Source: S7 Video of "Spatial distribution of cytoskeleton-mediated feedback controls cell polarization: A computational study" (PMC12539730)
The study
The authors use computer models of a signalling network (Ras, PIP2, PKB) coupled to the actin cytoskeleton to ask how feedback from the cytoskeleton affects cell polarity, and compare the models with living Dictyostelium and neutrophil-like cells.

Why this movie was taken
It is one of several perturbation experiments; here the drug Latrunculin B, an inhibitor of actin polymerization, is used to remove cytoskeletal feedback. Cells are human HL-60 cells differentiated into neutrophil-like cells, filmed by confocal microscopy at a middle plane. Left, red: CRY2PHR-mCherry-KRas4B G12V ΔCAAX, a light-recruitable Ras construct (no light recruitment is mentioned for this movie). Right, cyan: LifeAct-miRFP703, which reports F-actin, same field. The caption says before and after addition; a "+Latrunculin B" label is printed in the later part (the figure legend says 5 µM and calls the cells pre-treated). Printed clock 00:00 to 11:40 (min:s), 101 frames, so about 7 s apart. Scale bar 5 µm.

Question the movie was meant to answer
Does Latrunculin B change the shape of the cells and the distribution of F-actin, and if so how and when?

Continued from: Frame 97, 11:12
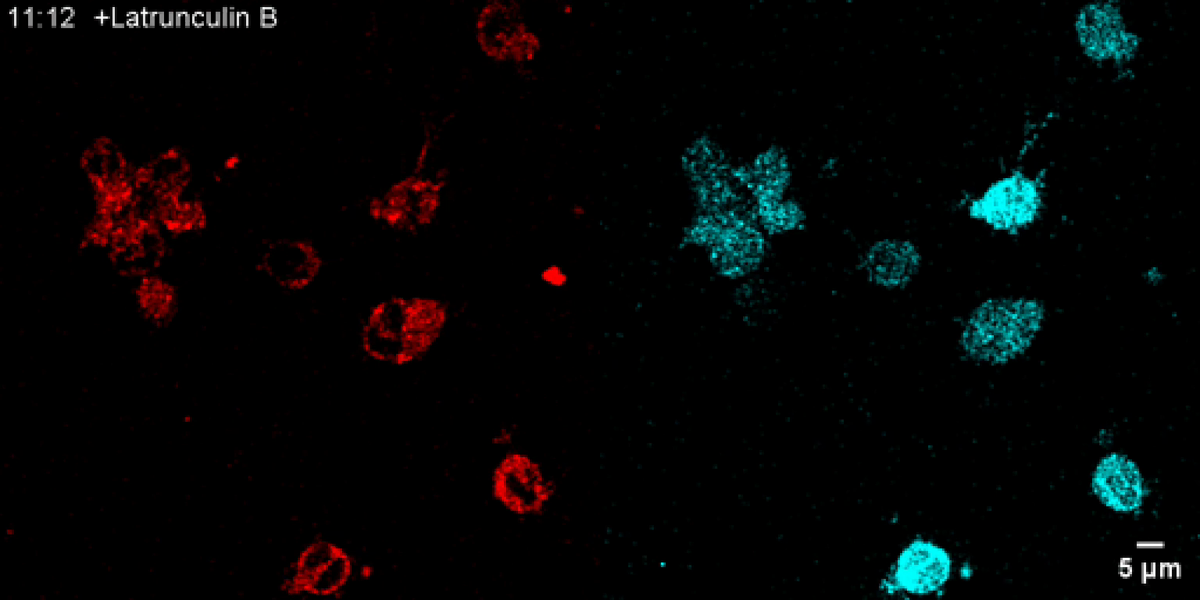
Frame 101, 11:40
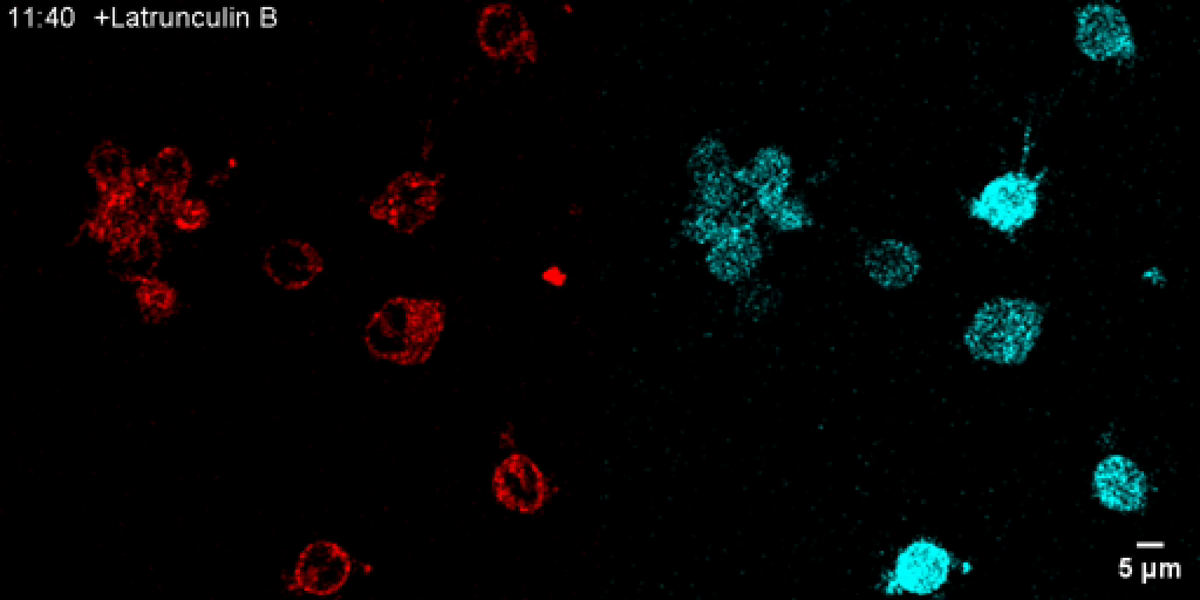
The cells end the movie without filament-driven shape, and the last asymmetries are still slackening. The tapered cell becomes plumper and rounder between 11:12 and 11:40, its length falling from about 1.4 to 1.25 times its width, so whatever held its oval was yielding slowly; a small section change may contribute. The dim cell is now almost circular. The strands above the second cell down on the right change angle and apparent number from frame to frame without steady extension, which fits limp membrane tethers better than stiff filopodia. The cluster stays lobed and loosely joined. Three nuclear shadows can still be followed there, so the extra lobes do not mean extra cells.

Across the movie, organized F-actin disperses within about 20 s of the label appearing, and fronts stop. Rounding takes seconds in the bottom cell and minutes in the tapered cell; the second cell down on the right was already retracting before the drug and counts for less. That pattern suggests F-actin maintains polarized shape, while adhesion and residual tension set how slowly it is lost. The Ras construct cannot show whether signalling polarity also disappeared: in other work, differentiated HL-60 cells under latrunculin can still show Rac oscillations (PMC10553818). There is no vehicle control here.

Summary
These neutrophil-like cells polarize by assembling F-actin at one end while the rear retracts, probably by contraction. From 00:00 to about 03:20 they built, moved and lost fronts individually. One cell grew a crescent (00:42-01:31), concentrated it into a single lobe (01:59-02:13), then reversed at 02:20-02:27, and its front receded about 8 µm by 03:23. Meanwhile the leftmost cluster cell, the dim cell and the topmost cell built new F-actin-rich ends. The tapered cell's front collapsed by 01:31 and had rebuilt by 03:16, so this turnover was spontaneous and reversible.

The Latrunculin B label appears at 03:16. Organized F-actin was still visible at 03:23 but largely diffuse by 03:37, as expected when filaments turn over without usable monomers. No LifeAct-rich front advanced afterwards. Shape followed at different speeds: the bottom cell rounded within about 10 s, while the tapered cell was still becoming rounder at 11:40. Adhesion and residual tension probably set this lag. From about 09:27 one cluster cell pinched into two lobes. Focus shifts affected many frames, and the section stayed higher from 05:08 on. The Ras construct, not recruited here, reports mainly the cell body.

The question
Yes. After Latrunculin B, LifeAct changes from rims, caps and contact bands to a diffuse signal, and most elongated or angular cells become compact and mostly round. Compare 01:17 and 02:27 with 05:08 and 11:40, which are all high sections. F-actin disperses mainly between 03:23 and 03:37; rounding takes from seconds to eight minutes. This order fits loss of filament support causing the shape change, except that the second cell down on the right was already retracting before the label.

The movie answers when and what clearly, but how only partly. There is no vehicle control, the true addition time is known only from the label, and saturation could hide weak cortex in the two brightest cells. In the study's CK666 movie, by comparison, cells also became rounder but kept LifeAct-rich spikes for about ten minutes, so loss of nearly all organized F-actin is not simply what drug addition and imaging do. Whether Ras polarity was lost cannot be judged; in other work, latrunculin-treated differentiated HL-60 cells can still show Rac oscillations (PMC10553818).

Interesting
1. The cluster shows about six rounded lobes at 11:40, but only three nuclear shadows. The right-hand cell split into a nuclear and a Ras-construct-rich lobe between 09:27 and 10:37, minutes after F-actin dispersed. Uneven membrane support, blebbing or residual myosin contraction could do this. Confidence is high that this cell became lobed, low in the mechanism. A myosin inhibitor, membrane and nuclear labels, and z-stacks would distinguish these.

2. The long tether carries some Ras construct, is beaded by about 04:19 and is still partly visible at 11:40. A second strand runs from it toward the topmost cell, which had touched this cell at the start. Losing its actin core could allow tension-driven pearling, while adhesion holds the ends. Confidence is moderate, because focus also changes its appearance. Membrane labelling, altered membrane tension and an adhesion-blocking antibody would test this.

3. One cell's broad crescent became a single lobe by 01:59, then collapsed without drug. This could be competition between front regions followed by delayed inhibition or tension feedback, which limits actin assembly in neutrophils (PMC4900667). Confidence in the sequence is high, in the mechanism low. Imaging active Ras and F-actin together, with Arp2/3 or myosin inhibition, could show which signal leads.

